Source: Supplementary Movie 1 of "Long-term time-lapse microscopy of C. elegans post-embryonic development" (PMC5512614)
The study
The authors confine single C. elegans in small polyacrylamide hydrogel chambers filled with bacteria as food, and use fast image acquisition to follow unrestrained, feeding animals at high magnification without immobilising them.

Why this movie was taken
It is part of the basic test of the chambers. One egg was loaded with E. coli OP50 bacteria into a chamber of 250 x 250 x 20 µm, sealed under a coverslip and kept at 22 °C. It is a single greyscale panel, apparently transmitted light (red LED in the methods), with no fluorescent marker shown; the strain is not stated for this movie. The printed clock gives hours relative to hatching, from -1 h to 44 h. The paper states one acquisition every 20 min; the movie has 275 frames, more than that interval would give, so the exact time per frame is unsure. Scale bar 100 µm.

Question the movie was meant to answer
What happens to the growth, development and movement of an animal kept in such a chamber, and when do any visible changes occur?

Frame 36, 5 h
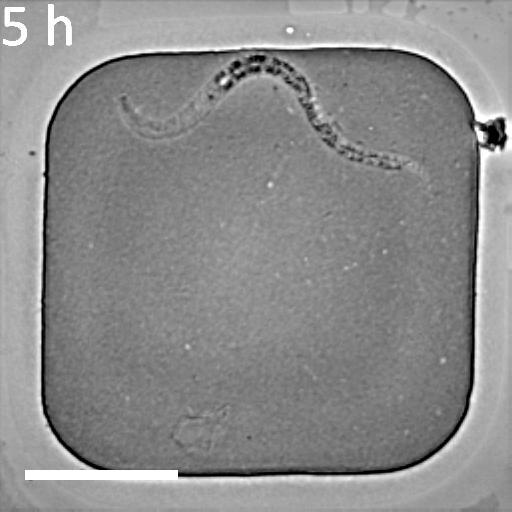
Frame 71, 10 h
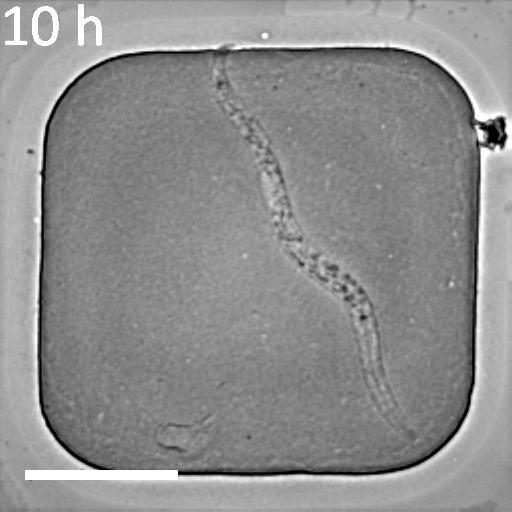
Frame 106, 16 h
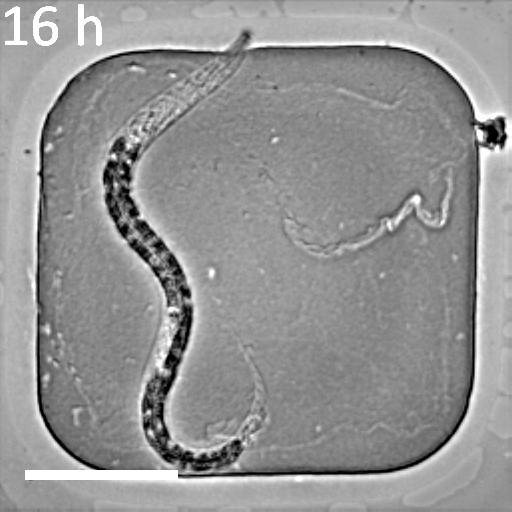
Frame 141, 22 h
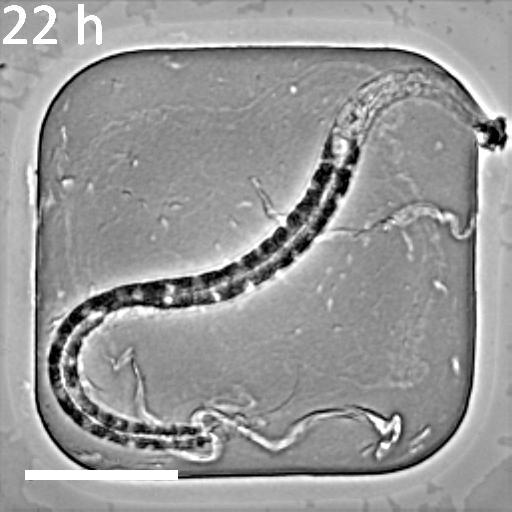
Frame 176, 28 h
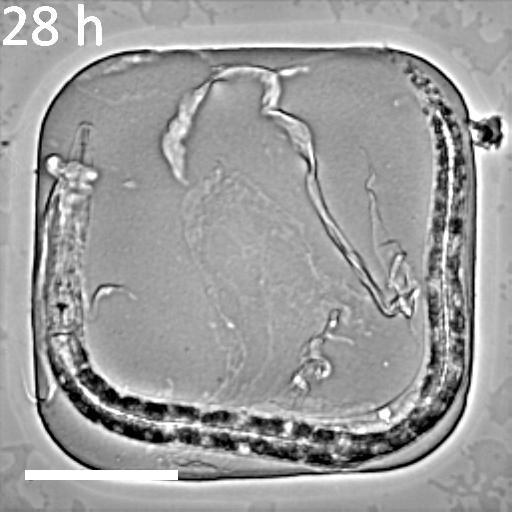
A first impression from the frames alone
The gut loses and regains its dark granularity within one to two hours around each moult, perhaps too fast for simple fasting. Seen: the intestinal cells are nearly black blocks at 8 h, still dark at 9 h, pale at 10 h and dark again by 12 h. They are pale and patchy at 18 h and dense again at 20 h, and patchy again around 25 h. Established: feeding pauses in lethargus, but in other work starved larvae take many hours to days to use up their fat. Inference: the fall and refill may be a programmed mobilisation of lipid or gut-granule contents, for example to pay for new cuticle, or a reversible optical change in the granules (pH, content, clustering), rather than passive starvation. Focus and body rolling also change contrast, so this stays uncertain.

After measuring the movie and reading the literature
Worm gut pales at every moult, then refills
In two of two worms, dark material in the gut faded before each of four moults and returned over the following hours; published work on fat use during moulting suggests why, but these movies do not test the cause.

C. elegans larvae stop feeding and become quiet at each moult while they build a new cuticle. Here the gut cells, normally dark with granules, pale at that time and then darken again. The movies cannot say what is lost: there is no lipid marker, no mid-stage fast and no block of lipolysis.

The observation holds at 8 of 8 moults in two animals with medium and strict darkness thresholds. In the main movie strictly dark area fell by 84, 73, 43 and 40 per cent, lowest near 10.3, 18.1, 24.7 and 35.0 h, at or shortly before the shed cuticle appeared. The first reader listed three moults; the fourth also dips. Falls above 20 per cent start only before moults. An interior-only measure away from the walls agrees. Wall and debris sharpness and background stayed steady, ruling out global focus and light, but not the worm's own depth or rolling.

Some measurements go the other way. A loose threshold shows no loss at the first moult of Movie 6 (ratio 1.03), so it is very dark material that goes. Interior contrast did not recover after L4. Texture falls clearly only at L1. Frames 70-71 exaggerate the L1 trough, and single mid-stage frames can drop to 0.66 of the median. Gonad overlap and rolling weaken L3-L4.

The fall takes about one to three hours and the return about one to three more, longer relative to the grown body. A hatchling first fills in five to six hours, so such refilling is ordinary.

The best inferred cause is net lipid use while feeding is off and cuticle is made. Grubbs and colleagues found L4 lethargus depletes fat more than an hour of mid-L4 fasting, with an ATP dip in L1 lethargus. One hour of fasting also lowered fat, which weakens the reader's premise. A dark-field study ties gut scattering to lipid droplets but suggests storage, not loss, near L1-L2; that conflict is unresolved. A change in granule optics remains possible and would fit the loose-threshold result.

The source paper does not report gut darkness in the text passages, Figures 1 and 4 or supplements I read. The core idea is already published. What is left as new is a label-free timeline of four moults in two individuals, with the first proportionally deepest at two of three thresholds. A lipid-droplet reporter through L1 lethargus, beside a matched mid-L1 fast, would settle how much is moult-specific.

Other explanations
(1) Fasting alone, no extra moult-specific use: about 15%. Fits timing and refill. Grubbs argues against it at L4; untested at L1-L3.
(2) Reversible change of granule optics (pH, content, clustering, dispersal), or loss from lysosome-related gut granules: about 15%. Raised because very dark pixels vanish while loosely dark area is kept in Movie 6 L1 (1.03 loose, 0.25 strict), which dispersal or milder scattering would also give. PMC5473760 attributes scattering in embryo and adult gut mainly to lipid droplets, not to Nile-Red LROs, but that is not larval lethargus.
(3) Focus, rolling, gonad overlap, flattening as main cause: about 5%. Real in single frames and in L3-L4; the paper notes flipping during moults. Against: static sharpness unchanged, though this cannot test the worm's own depth; progressive fall over many frames; both gut rows pale in L1; interior-only measure agrees; second animal.
(4) Emptying of lumen bacteria: unlikely. Dark blocks flank a bright lumen line.
(5) Illumination or display scaling: not supported, background moves 1-3 levels.
(6) Green overlay in Movie 6 brightening the grey: cannot be wholly excluded. Under bright green, 12-47% of pixels remained dark (<60) in the red channel, so it is not simply filled in; the main movie has no overlay.

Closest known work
Nearest: PMC7173979 (Grubbs 2020, opened). Same: fat falls in L4 lethargus, more than in mid-L4 fasting; ATP falls and recovers around L1 lethargus; dense intestine said to correlate with fat. Differs: fixed or pooled animals, fat shown at L4, no label-free course through four moults or refill in the passages read. Left as new: timing and relative depth of visible gut paling and refill at all four moults in 2 individuals.
PMC5473760 (dark-field fat assay, opened): gut scattering tracks fat and falls in starvation; infers a storage burst near L1-L2, opposite in direction, from culled groups.
PMC4237402 (lethargus transcriptome, opened): lipid metabolic genes among those down-regulated in the moult; no gut imaging in the passages read.
PMC4938646 (beads for staging, abstract only): marks moulting larvae without a transgene; not gut optics.
PMC3502458 (diet and larval lipid droplets, abstract only): different setting.

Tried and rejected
Masks alone were inadequate late on, absorbing walls and old cuticles; I used absolute dark area, then an interior-only check that agreed for L1-L3 but showed no L4 recovery. Texture contrast dipped clearly only at L1. Loose threshold: weak dips, absent at Movie 6 L1. Frame difference and mask overlap for quiescence are confounded by size, cuticles and the loss of contrast itself, so I do not claim which comes first. Patchiness along the gut in the fourth moult is dropped: gonad overlap and rolling explain it as well. Literature searches found no plot of gut transparency through all moults; that is a limited search of openly licensed papers.

